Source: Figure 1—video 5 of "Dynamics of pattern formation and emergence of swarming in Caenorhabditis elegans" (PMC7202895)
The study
The authors film C. elegans on agar plates with bacterial food, varying strain, worm density, ambient oxygen and type of bacterial lawn, and compare the worms' collective behaviour with a mathematical model.

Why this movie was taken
Bacteria use up oxygen, and a very thick lawn can lower the oxygen level considerably, so the authors tested worms on such a lawn. The worms are npr-1 mutants, a strain known from earlier work to be oxygen-sensitive and to group together on ordinary lawns. The lawn was made very thick by adding yeast extract to the nematode growth medium (NGM) plate. Single greyscale view; no fluorescent marker is mentioned. The type of illumination, the bacterial strain and the age of the worms are not stated for this movie. The printed clock reads day:hour:min:s and runs from 00:00:00:00 to 02:01:48:32 (about 49.8 h). Many frames are repeats. No scale bar is given.

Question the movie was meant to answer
How do npr-1 worms distribute themselves on a very thick bacterial lawn over time, and do they group together or not?

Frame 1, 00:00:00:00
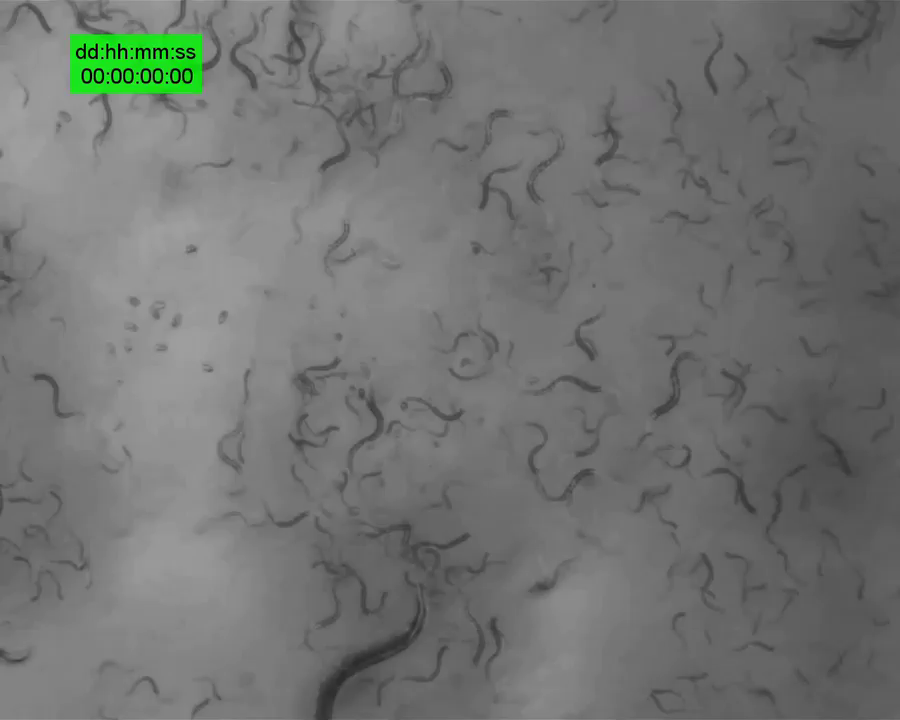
The system is a population of npr-1 worms feeding and breeding on a lawn of respiring bacteria. Loss of the neuropeptide receptor NPR-1 is known from other work to leave the oxygen-sensing neurons (URX, AQR, PQR) and the RMG hub interneuron strongly coupled to behaviour. Such worms speed up and turn away from atmospheric oxygen (21%), and settle where it is lower. On ordinary lawns they gather at the thick border and in groups, and touch and pheromone cues also contribute. Here the yeast extract feeds very dense bacterial growth, whose respiration could lower oxygen across the whole lawn. The movie therefore asks whether these worms still group when low oxygen may be available everywhere; oxygen itself is not measured.

At the start the worms are spread widely and unevenly. Most lie singly or in loose, crossing handfuls, with more crowding in a few patches and no large compact aggregate. The population is already breeding: one thick-bodied worm, probably an adult, lies among many much smaller, thinner animals that are probably larvae of several stages, and small oval bodies, probably eggs, sit together in a sparsely occupied area. A single frame cannot show whether the worms are roaming or feeding in place.

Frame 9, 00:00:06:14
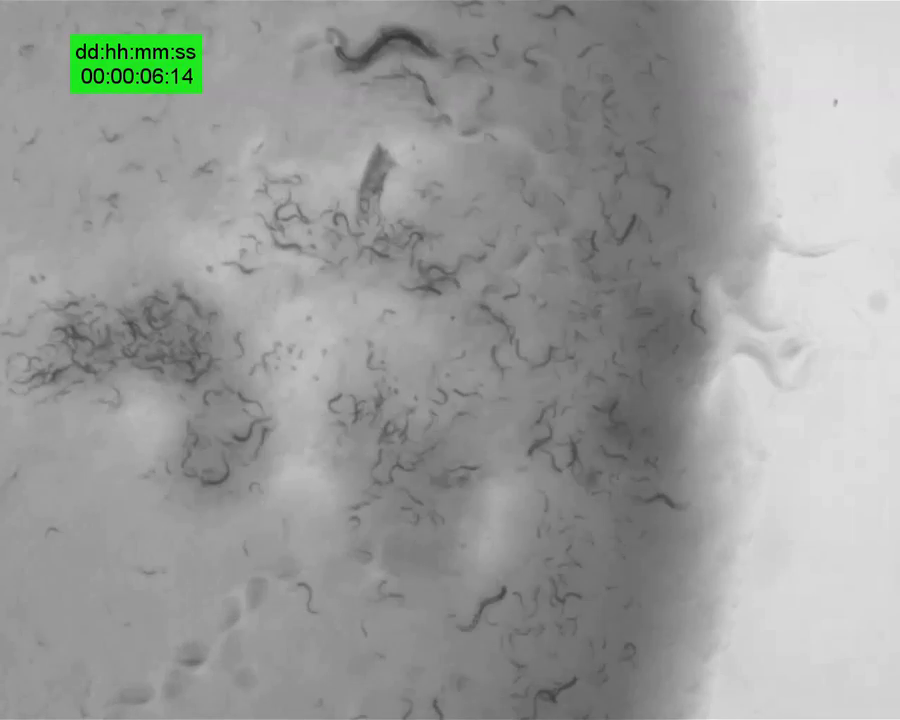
The worms are crowding in some parts of the lawn and not at its border. The view has changed to a wider field that includes the lawn edge, so differences from the first frame cannot be read as movement over these six minutes. In the lawn's interior, many thin worms, probably larvae, overlap in one dense patch. Others form looser, branching groups, and many more lie singly between them. The earlier finding of no large aggregate therefore held only for that smaller field.

The darker border band, probably the thickest bacteria, holds mostly scattered worms and no continuous crowd, unlike the border gathering known from ordinary lawns. One guess is that bacterial respiration lowers oxygen well inside this lawn too, weakening the border's advantage. The dense patch could reflect mutual attraction, a local oxygen or food difference, or siblings still near where they hatched. Few if any worms are clearly out on the bare agar; the wavy streaks there are probably tracks.

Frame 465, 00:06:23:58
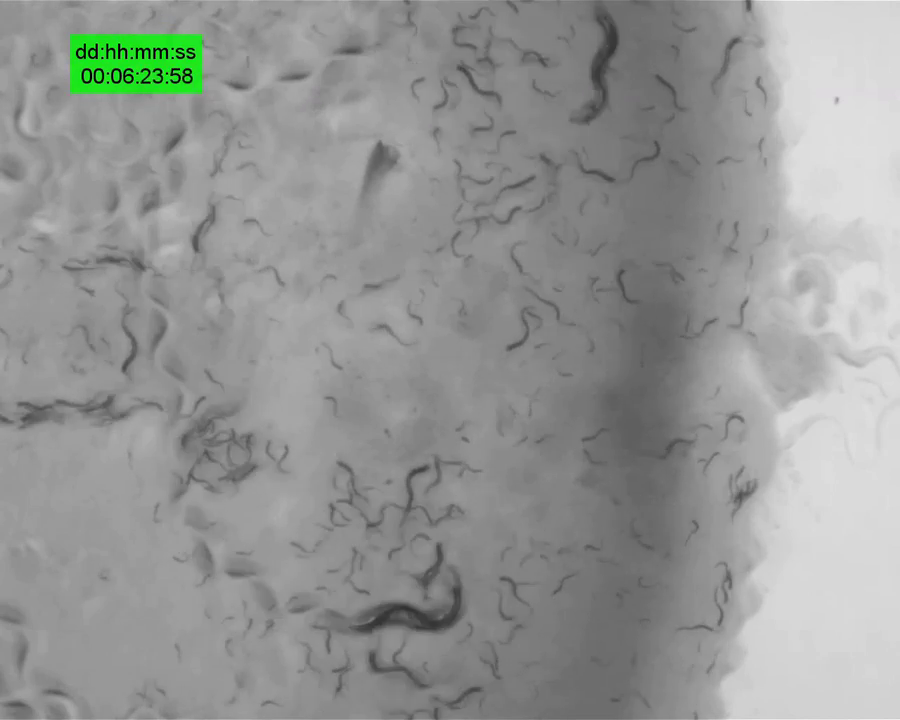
The worms are opening up their densest crowd and beginning to gather at the lawn's margin. The view has stayed fixed, so this is real movement. The interior patch loosens within about two hours and by six hours is reduced to narrow strands of overlapping worms, plus one small tangle at the end nearest the border. The strands may follow ridges or the margins of a grazed patch; mutual contact could help hold them. Elsewhere small and larger worms mostly stay single or loosely crossed.

At the outer margin, worms crowd into a dense cluster at 05:37, with what looks like a thick adult among them. They have strung out along the edge by 05:42, and a small bundle lies there at 06:24. Gathering at the border is therefore present but brief, so low oxygen may be widely available without removing the edge's attraction; oxygen remains unmeasured.

At 05:42 a thick adult is out on the nearly clear agar. By 05:48 it is gone from there and fresh wavy tracks run across agar that was unmarked before, probably smeared with bacteria from its body. The lawn interior becomes pitted, probably by crawling and feeding, and the border turns ragged and creeps outward, which such excursions could help cause.

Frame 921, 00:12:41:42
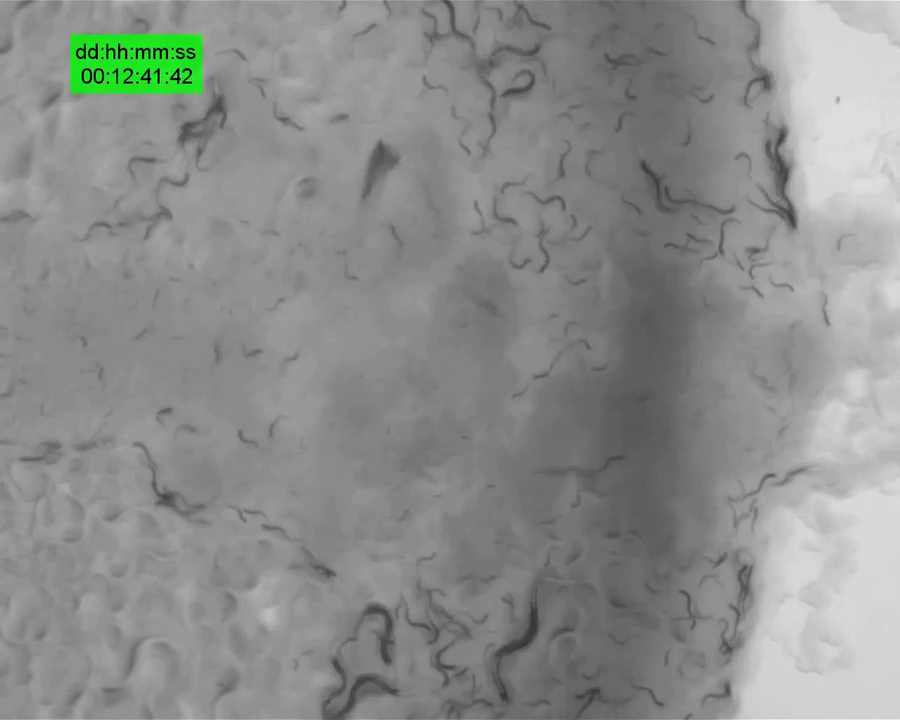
The worms are dividing into two moving fronts and leaving a nearly empty strip between them. The two interior strands drift slowly apart over these six hours. The lower strand now bends along the edge of freshly pitted lawn and continues as loose tangles toward the border. The upper group also shifts away from the middle, and even the dark border band empties between them. Clumps tighten and break within about an hour, so individuals probably exchange while the line persists.

This resembles a feeding front: worms probably slow where food is better and leave where it is grazed, with oxygen and contact helping hold them together. But the emptied strip is not clearly thinner and partly darkens, so bacterial regrowth or avoidance of very low oxygen could also explain it.

Worms increasingly line the outer margin in chains and small bundles. Beyond it they appear to be planting new lawn. Another thick adult crosses the agar at about 06:35 and leaves a track, and over the next five hours the adults' tracks broaden and darken into bacterial ridges while agar away from them stays nearly clear. Small worms then occupy the new growth. Grouping persists, but as thin lines, without one large aggregate.

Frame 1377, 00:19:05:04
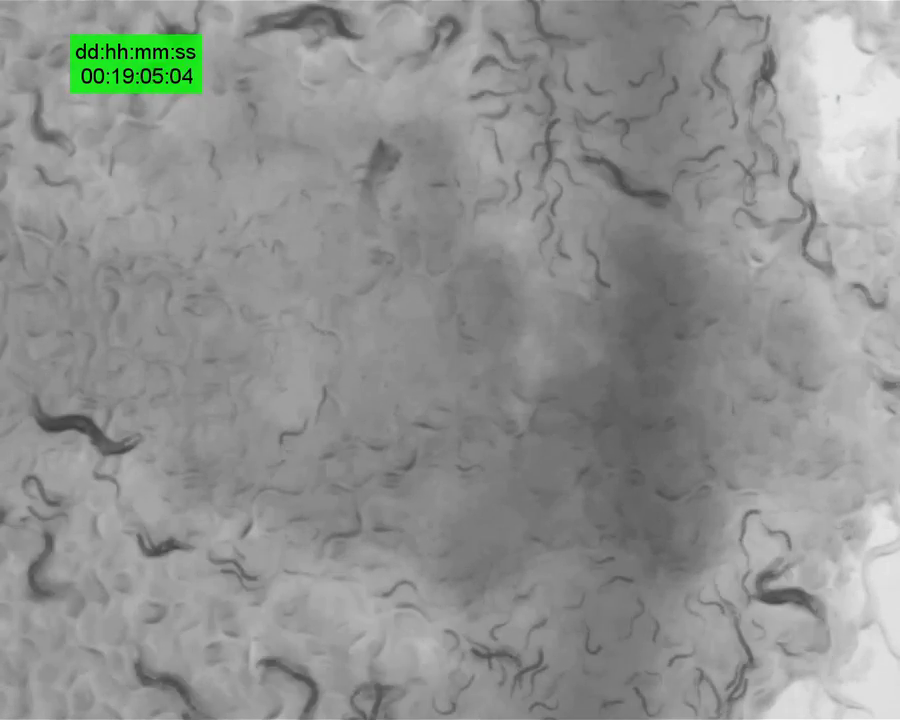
The two fronts stop separating and then fray, and the strip between them begins to refill. The lower line holds its place along the pitted lawn for about five hours, gathering a compact bundle at its inner end around hour 16 that loosens again within roughly an hour. By hour 19 the line has broken into separate thick worms and small tangles, so contact or local conditions hold worms only briefly.

Small, faint worms, probably young larvae partly buried in bacteria, now dot the strip, and its smooth surface is becoming roughened. This weakens the idea that the strip repels all worms, as very low oxygen might; larger animals still mostly stay at its margins. Size-dependent behaviour or local hatching could explain this.

In the upper border band many worms lie apart, as expected if low oxygen is widespread, though unmeasured. Thick worms are seen more often, through growth or arrival. The fringe keeps spreading outward, and worms line its edge in short-lived bundles.

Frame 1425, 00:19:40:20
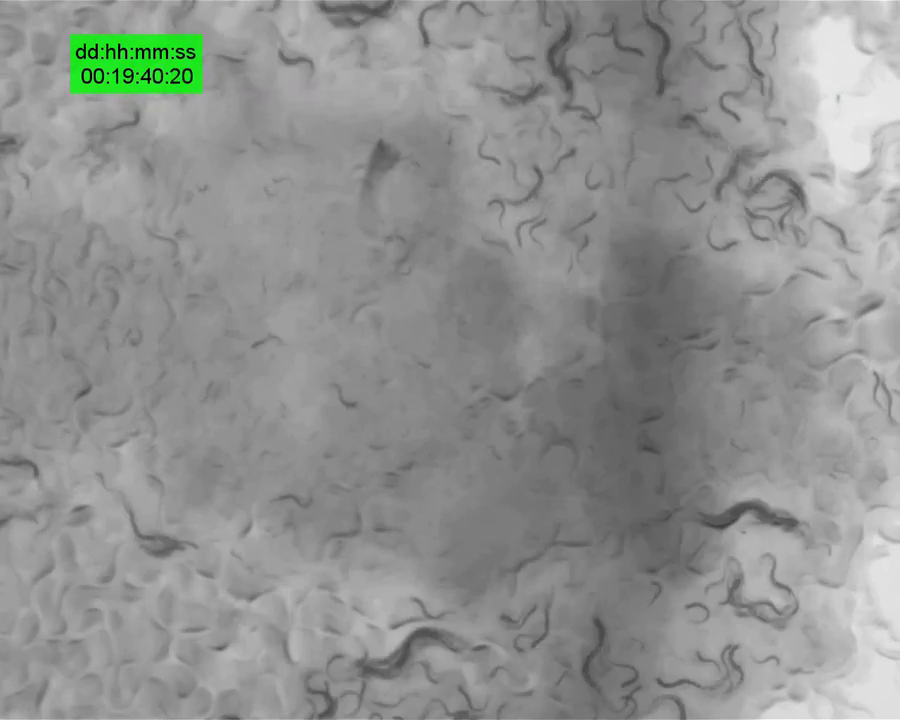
The population keeps its layout while individual worms turn over within minutes, so the crowded zones are places worms pass through rather than fixed groups. On the inner part of the lower line, several thick worms tangle together by 19:11, thin to a few by 19:16, and have left by about 19:28. Such brief contact suggests that attraction or slowing on meeting is real but weak, as might be expected if low oxygen is widespread; chance crossings along a shared feeding margin could also produce it.

Larger worms still mostly travel along the pitted lawn and the upper border. One thick worm enters the strip at 19:34 and is gone six minutes later, so the strip does not exclude large animals, though they do not settle there. Small, faint animals remain scattered across it. Near the upper outer margin, several worms curl together by 19:40, so small clusters are still forming elsewhere as others disperse.

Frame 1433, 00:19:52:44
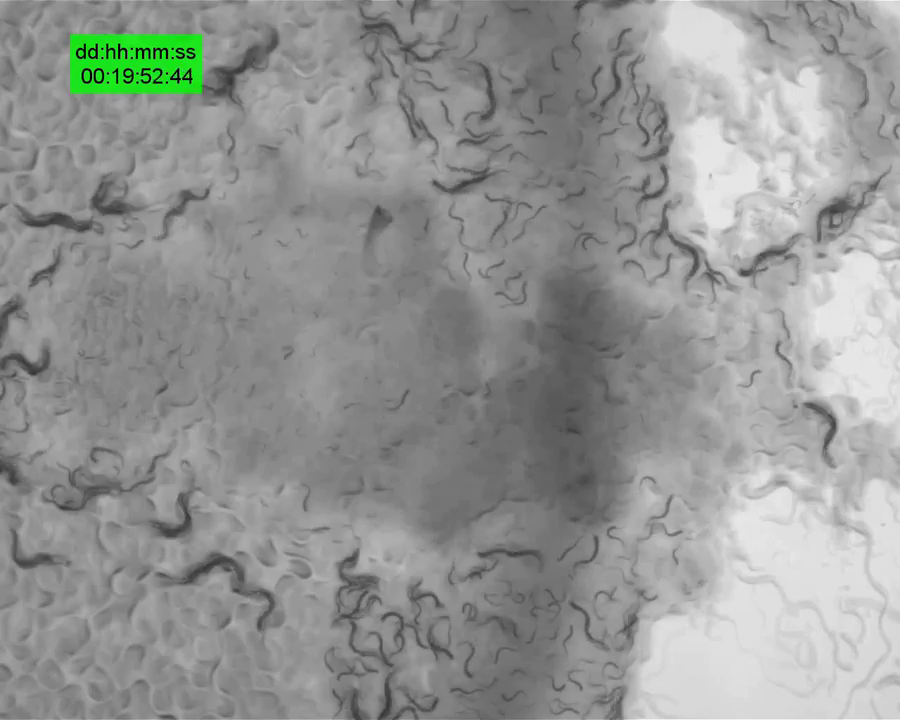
The worms are ringing a patch of smooth lawn rather than flanking an open strip. The view widens between 19:45 and 19:52, so what it newly takes in is not change over these minutes. Thick worms are now visible along the pitted lawn at the patch's inner end too, linking what I called two fronts. This corrects the "strip" reading and suits a feeding margin closing around less-used lawn, though a local oxygen difference could also hold them there.

Before the view changed, the curled cluster near the upper outer margin opened into a few loosely crossed worms within five minutes, again showing brief contact.

The wider view shows worms packed along the lawn's edge, and a compact tangle on a bridge of bacteria beside nearly clear agar. Grouping is therefore stronger at some edges than earlier fields suggested. Thin or broken lawn probably admits more oxygen, so worms may cluster where bacteria end; avoiding bare agar alone could also line them up.

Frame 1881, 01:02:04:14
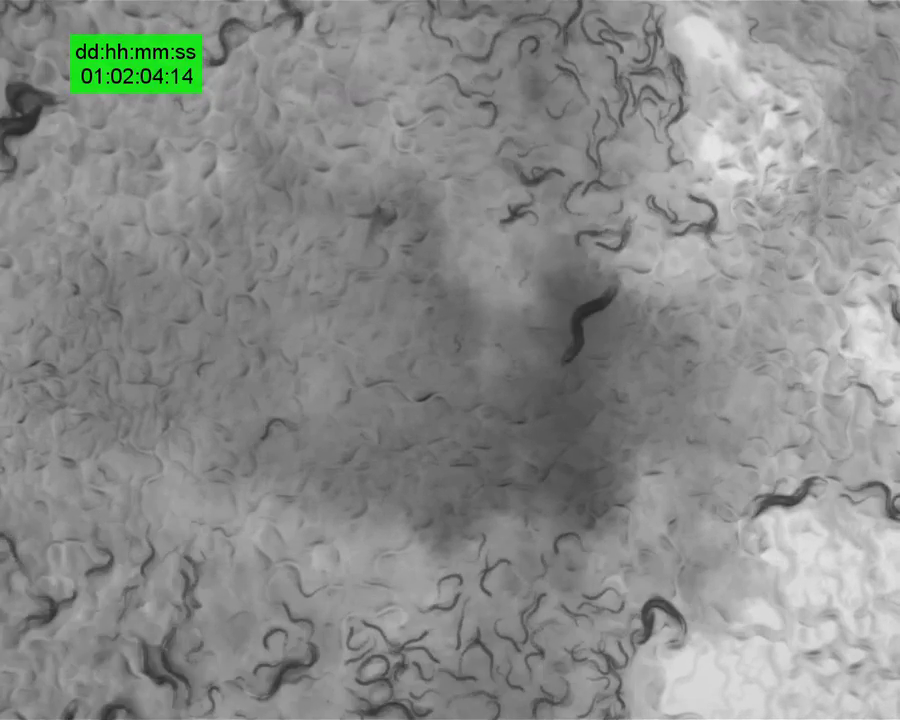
The worms are wearing down the thick lawn where they are crowded, while small animals work over the patch from within. The dark border band pales beside both crowds, while the sparsely occupied core darkens further. That contrast supports grazing at the crowds, with bacteria probably still thickening where few larger worms feed. Short, faint worms and pits fill the once-smooth patch by about hour 26; larger worms leave its inner end instead of advancing, which weakens my earlier idea of a feeding margin closing inward. Thick adults cross the patch one at a time, at 20:00, 21:42, 22:18 and 25:52 among others, and lie on the core at 21:55 and 26:04, so they visit without gathering.

Grouping stays local and brief: one tangle near the lower interior at 21:55 has loosened by 22:58, and a ring-like one by the upper border at 25:00 has opened by 26:04. Bacteria spread over the nearly clear agar, and the bridge crowd disappears while bundles persist at other thin edges. That fits edge-dependent clustering, perhaps through oxygen, though food and contact could also explain it.

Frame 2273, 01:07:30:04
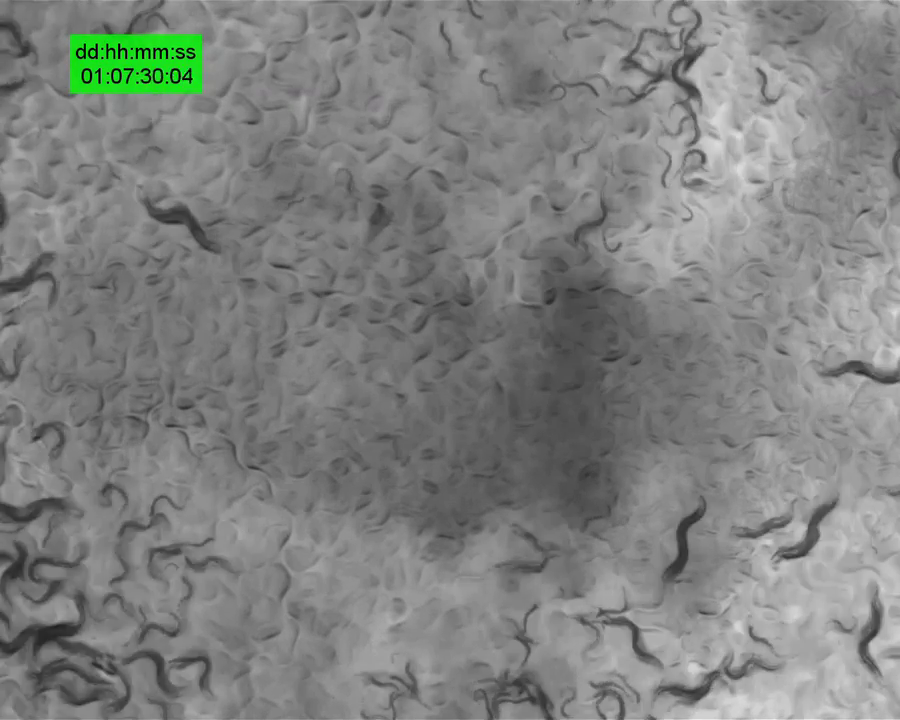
The worms break up their two border crowds as the bare gaps beside them fill with bacteria. Intermediate-sized worms stay packed in both crowds until about hour 29, with one knot beside the upper gap at 26:57 gone within an hour. The crowds then thin, leaving small tangles by 31:30, while the clear agar becomes covered and pitted. Losing a sharp edge, and perhaps its oxygen difference, could release them; grazed-out food or growth and departure could too.

Thick worms, probably adults, now travel across that newly covered ground. Several lie near one another by hour 31, mostly without touching, so proximity alone does not hold them together. Adults still cross the patch and core singly or in pairs without settling, while small animals and pits now fill it throughout.

Larger worms instead thicken into a loose crowd in the lower interior, away from any visible edge, which weakens my edge-dependent explanation. Grouping persists, but it moves and stays loose.

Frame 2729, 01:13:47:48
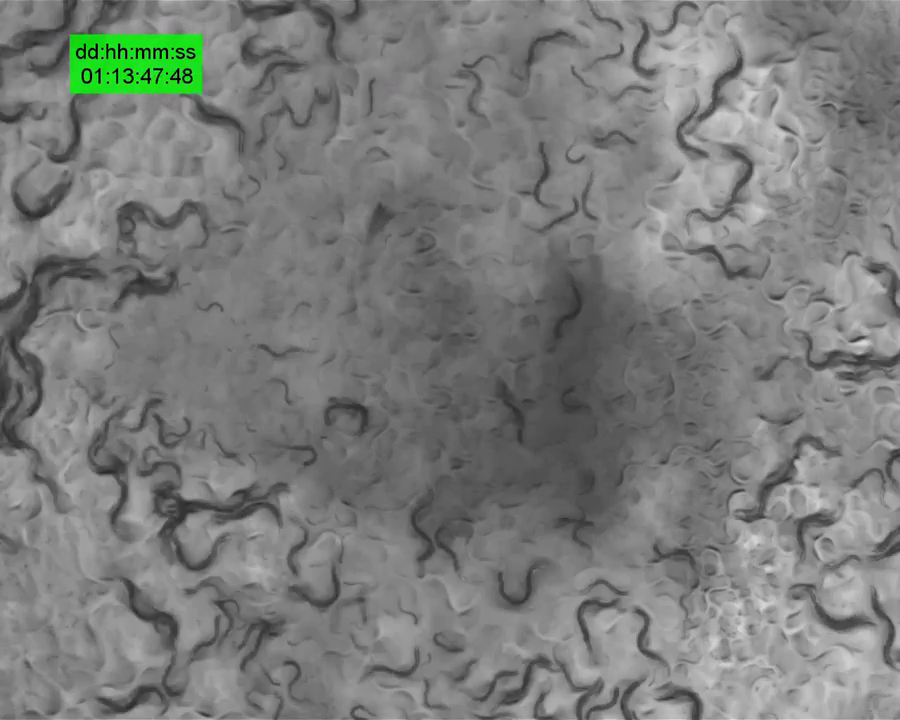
The population is becoming dominated by larger worms, which take over the ground around the patch without forming one lasting aggregate. Many slender, medium-to-large worms now occupy areas where small animals and pits predominated at hour 31. Larvae growing up probably explain much of this, though arrival may contribute.

The lower-interior crowd persists throughout, but its shape does not: it is a set of parallel bodies at 33:08, opens into loosely crossed worms around 33:30, and holds packed bundles again by 33:49. Meanwhile worms accumulate at the patch's inner end, where their cover roughly triples by about hour 36.5. By 37:48 the lower interior includes a branched bundle, and a longer chain follows the inner end. Brief mutual attraction or slowing on contact could do this, but higher density also makes chance meetings commoner.

Coarsely pitted, paler lawn spreads inward from the surrounding crowds, partly reviving the closing feeding margin I had weakened. The patch itself smooths as its small animals become fewer or less visible. Larger worms visit the core in small clusters, then singly, so it is accessible but still sparsely used. Oxygen could contribute, but food depletion may suffice.

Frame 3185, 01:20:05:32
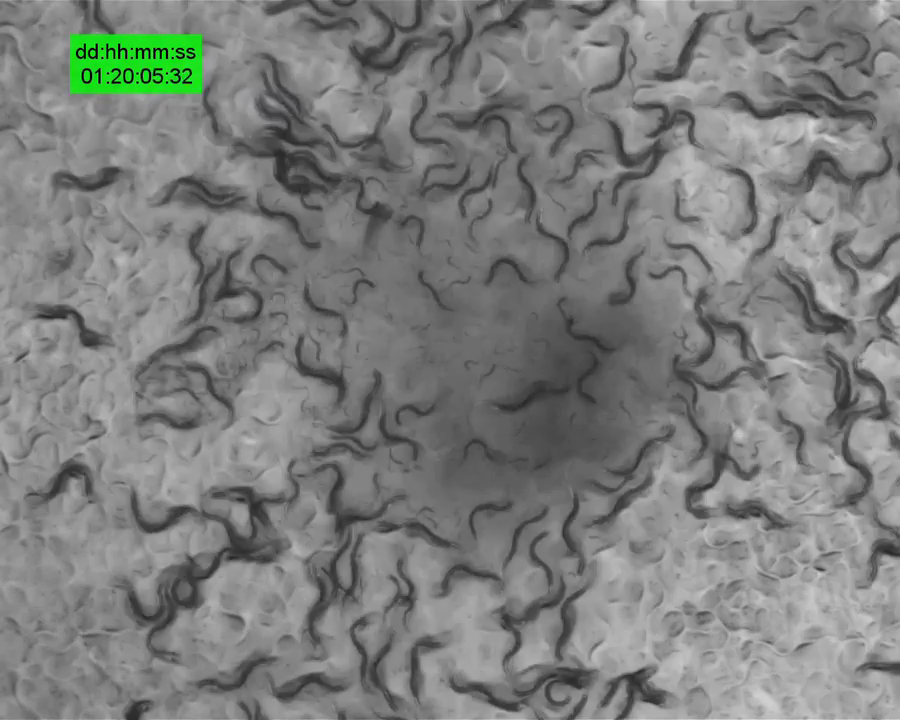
The larger worms are closing a feeding ring around the last thick bacteria, which now strongly supports the margin I first proposed, then doubted. The chain along the patch's inner end opens within about half an hour, but packed, side-by-side worms stand there again at 39:21 and thick chains at 40:13. Over the following hours worms shift inward from that end, leaving pale, coarsely pitted ground with only a few stragglers by 44:05. The smooth patch shrinks around the dark core, and slender and thick worms crowd most of its rim. Growth and arrival probably both add to their numbers.

Worms probably eat down the rim and move toward remaining food. Local grouping rides along with this: the lower-interior network makes a star-shaped tangle at 39:50, a ring at 40:53 and parallel bundles at 43:01, then loosens by 44:05 while a bundle gathers at the patch's upper inner corner. None lasts.

Larger worms enter the core, but only a few at a time. Very low oxygen there could limit settling, or the worms may simply stop at the first good food.

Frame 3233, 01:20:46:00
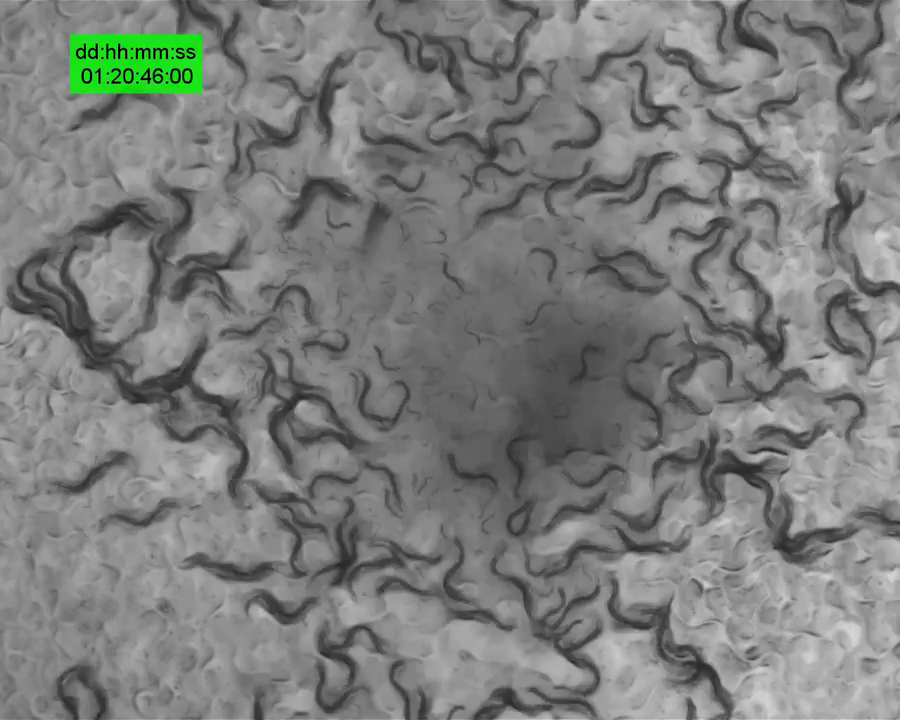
The worms hold the feeding ring around the last thick bacteria while their groups on it form and break within minutes, so the ring is a steady zone with changing membership. The bundle at the patch's upper inner corner draws out by 20:16 into a chain along the inner end. Beside the core, toward the border, a pack of side-by-side worms at 20:16 has opened by 20:23, and a branched chain has formed there by 20:46.

Some worms also group outside the ring. By 20:40 a loop of overlapping worms lies on grazed, pitted ground beyond the inner end, and by 20:46 it has shifted outward with several bodies packed in parallel. That ground is therefore not left only to stragglers, as I wrote. Food alone explains this poorly. Mutual contact probably helps, perhaps strengthened by higher oxygen over thinned lawn, which is unmeasured.

The dark core shrinks slightly as rim worms press in, probably by grazing; larger worms still only visit it.

